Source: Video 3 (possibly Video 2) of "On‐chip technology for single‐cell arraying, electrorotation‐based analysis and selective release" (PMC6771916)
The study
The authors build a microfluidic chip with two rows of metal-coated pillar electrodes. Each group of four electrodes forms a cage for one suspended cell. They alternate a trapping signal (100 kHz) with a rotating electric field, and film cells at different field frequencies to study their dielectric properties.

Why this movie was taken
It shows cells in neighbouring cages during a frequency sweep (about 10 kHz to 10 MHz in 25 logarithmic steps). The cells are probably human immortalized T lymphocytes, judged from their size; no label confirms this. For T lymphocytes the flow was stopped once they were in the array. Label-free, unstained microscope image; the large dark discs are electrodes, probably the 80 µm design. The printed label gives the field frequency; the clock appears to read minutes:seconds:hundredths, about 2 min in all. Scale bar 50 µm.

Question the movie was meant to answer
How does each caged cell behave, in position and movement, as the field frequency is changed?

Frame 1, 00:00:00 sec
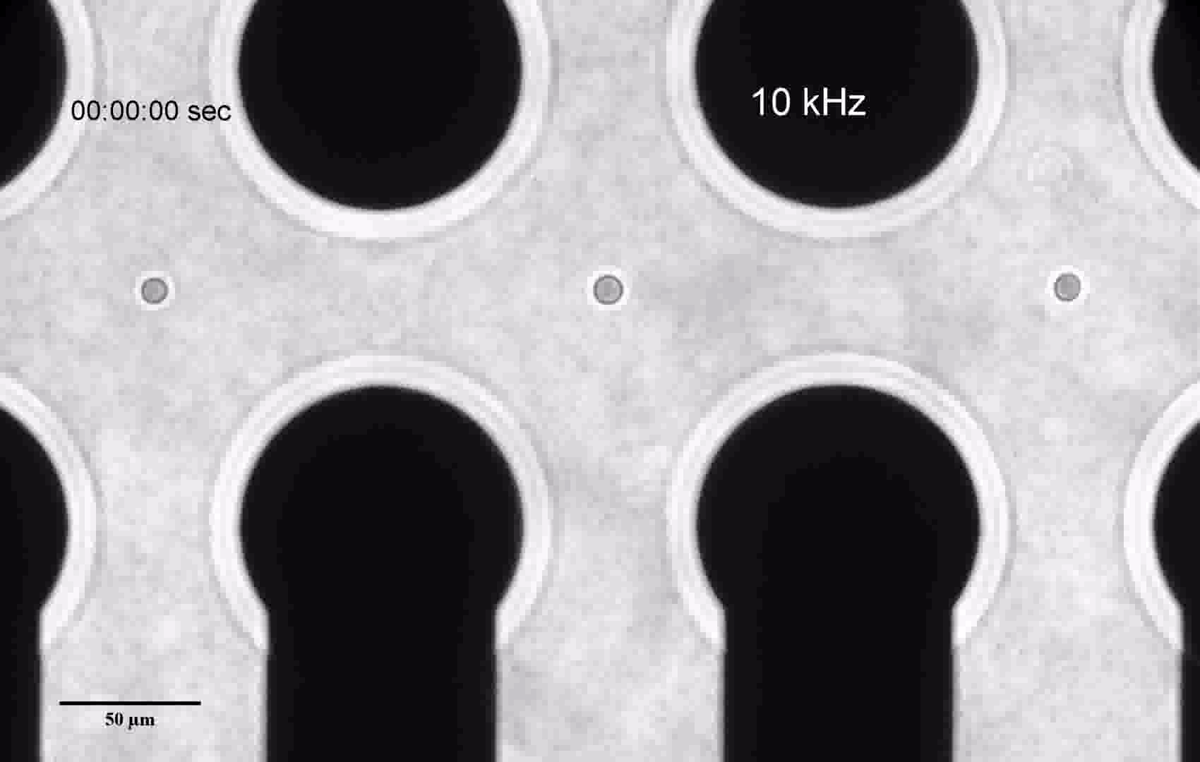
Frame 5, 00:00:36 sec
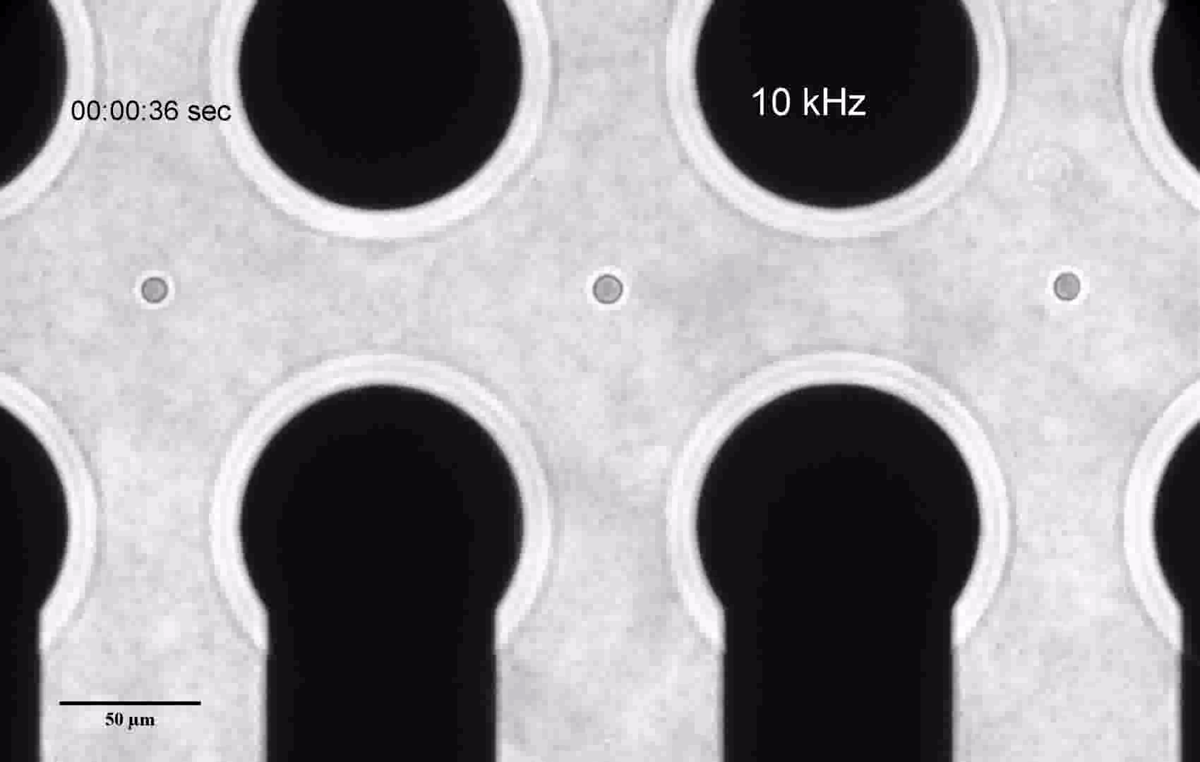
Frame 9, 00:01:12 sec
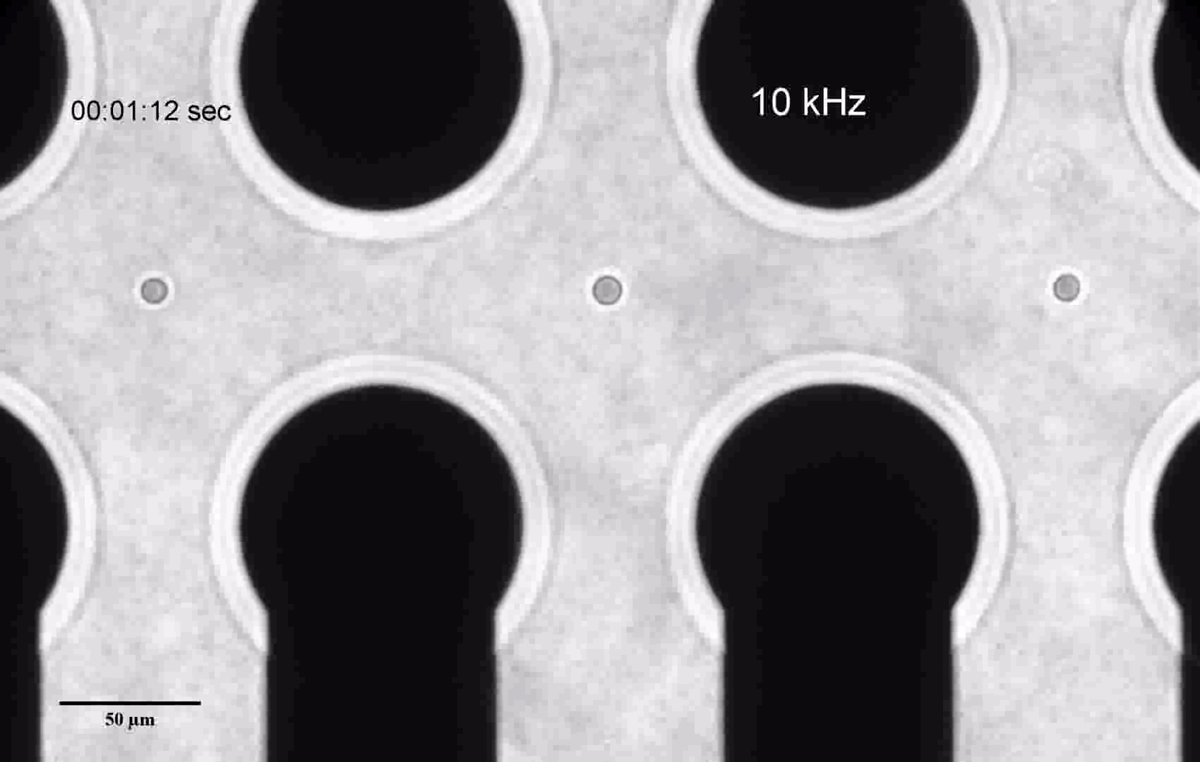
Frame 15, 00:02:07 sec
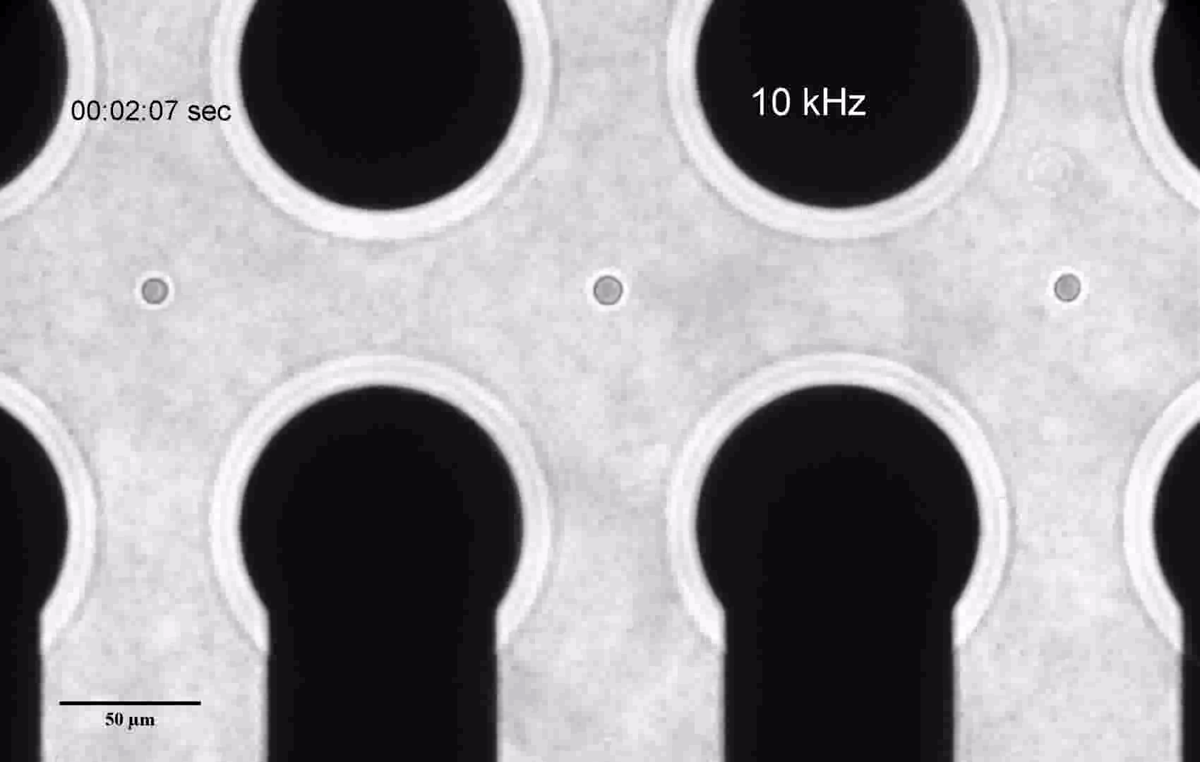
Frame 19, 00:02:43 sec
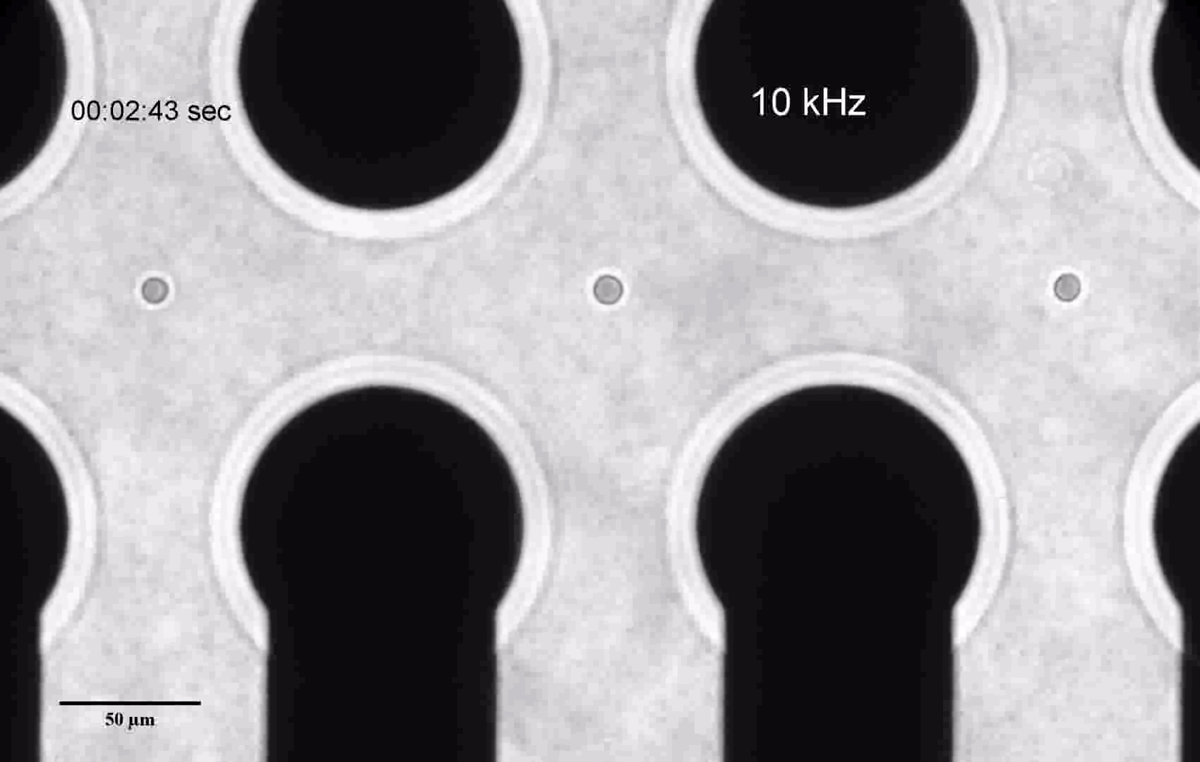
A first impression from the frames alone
The labels look like two interleaved geometric sweeps, and three of the four outward excursions fall in the second one. Seen: the spacing is irregular below 508 kHz (22 to 24, 51 to 57, 77 to 88) and regular above. Arithmetic on the labels: 10, 15, 24, 37, 57, 88, 137, 212, 328, 508, 786, 1217, 1883, 2914, 4509, 6978 and 10790 kHz share a ratio of about 1.547. The remaining labels, 22, 51, 77, 116, 265 and 400, fit another series with a ratio of about 1.51 if two members are missing. This does not match one 25-step logarithmic sweep. The cells sit farther from the midline at 22, 77 and 265 kHz (second series) and return at 24, 88 and 328 kHz (first series). Inference: clips from two sweeps may have been sorted by frequency, so 'out and back' could be alternation between two recordings rather than a response to frequency. The match is incomplete: 137 kHz is an excursion in the first series, and 51, 116 and 400 kHz are not excursions.

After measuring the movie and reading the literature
Uneven frequency labels are one fixed list
The oddly spaced frequency labels do form two interleaved series, but the same list recurs throughout the paper, and slow stage drift in both sweep movies (2 of 2) fits filming in the printed order rather than two sweeps shuffled together.

The movie films three T lymphocytes, each in its own electrode cage, while the rotating field is stepped through frequencies. The first reader saw that the labels look like two interleaved geometric series and suggested that clips from two sweeps had been sorted together, making the cells' 'out and back' displacement an editing effect.

What cannot be tested first: there is no generator log, and the reader's suggested test, smoother cell positions after reordering, did not decide (2.82 px printed, 2.55 and 2.96 reordered, random 2.95).

The numbers are right. Of 23 labels, 17 share a ratio of 1.547 and six fit a second series. The HeLa/M17 movie carries the same list with 150 and 176 kHz added, making 25, and the paper plots the same uneven points for all four cell types. The text says '25 logarithmic steps'. It is a standing list; why it has two grids is unknown.

The shuffling idea fails on an independent clock. The stage creeps sideways by about 0.4 px. In printed order the creep is nearly monotonic (rho -0.97); as two sweeps it is -0.43 or -0.76. Upper electrodes agree, and so do both electrode regions in the companion movie (0.98 against 0.31-0.77): four of four measurements in two of two movies. The centre cell's lasting shift after 786 kHz appears in none of the six second-series clips, arguing against filming those last. Against this reading, the first series alone is fairly smooth (7% of random splits), but the second alone is rough. Compression carry-over is the main caveat.

The excursions are real: up to 786 kHz all three cells move together in y, by up to about 2 um relative to neighbouring clips, mostly at cuts, while the electrodes stay still. Three of four upward excursions are second-series, but only three of six second-series clips show one, 116 kHz goes the other way, and p = 0.11. In the companion movie both cells depart at 77 and 116 kHz with the opposite signs. Residual liquid movement between recordings is my inference; no tracer tests it, and some movement occurs within clips.

A side lead from one clip: in the companion movie both cells labelled '150 kHz' turn as they do near 15 kHz. A label or entry slip is possible, not shown.

The nearest paper opened is the source itself. Observation confirmed, interpretation not supported, low interest.

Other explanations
A. Two separately filmed sweeps sorted by frequency. For: two ratios; 3 of 4 upward excursions in series 2; first series fairly smooth; series 2 then 1 nominally smoother overall (2.55 v 2.82 px). Against: 4 of 4 drift measurements; second series alone rougher than chance (4.24 px, 94th percentile); both series together ordinary (34th percentile). About 4%.
B. Strict clip-by-clip alternation between two generator programs. Gives the same order and drift; not excluded, and operationally the same as one list. About 3%.
C. Excursions are a response to field frequency. For: changes coincide with label changes, and in s004 both cells also depart at 77 and 116 kHz. Against: there the signs are reversed (77: +3.7 and +3.4 px; 116: -2.9 and -3.0), the largest departure is at 24 kHz, and cells in neighbouring main-movie cages, which turn in opposite senses, all move the same way. About 12%. A frequency effect that depends on flow direction or focus is not excluded.
D. Stage or camera jump. Excluded in the main movie: clip-mean stage y stays within 0.04 px while cells move up to 7 px.
E. Residual flow or pressure between clips: favoured, about 60%, no tracer. Against a purely between-clip cause: drift within the 15 kHz clip, and in s004 within-clip steps of up to 8 px, although cuts still average 4.5-4.9 px against 0.5-0.6 inside clips.

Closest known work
PMC6771916 (source, opened): nearest. Same frequency list in its plotted spectra; what it does not state is the two-grid structure, the omission of two clips from this movie, and the hops. PMC7143223 (opened at passages): dual-frequency electrorotation with a simultaneous confining negative DEP signal; same idea of separating trapping from rotation, but nothing in the passages read on interleaved lists or clip order. PMC6752768 and PMC8433418: abstracts only, not opened. Nothing biological is left as new; what remains is a note on movie assembly.

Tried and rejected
Label detection first used the wrong crop, redone in a check. Rotation tracking without subtracting the clip mean locked onto fixed shading and returned near zero. With the mean removed it gave mostly opposite-handed rotation of neighbouring T cells, but with correlations of 0.1-0.4 and some sign errors in the centre cell, so T-cell speeds were not used. The method works on HeLa and M17 (correlations mostly 0.5-0.88), with M17 speeds close to the published curve and HeLa speeds not. End-to-start position continuity does not separate the orders. Background-speck and brightness reordering were not carried through; stage drift was used instead.

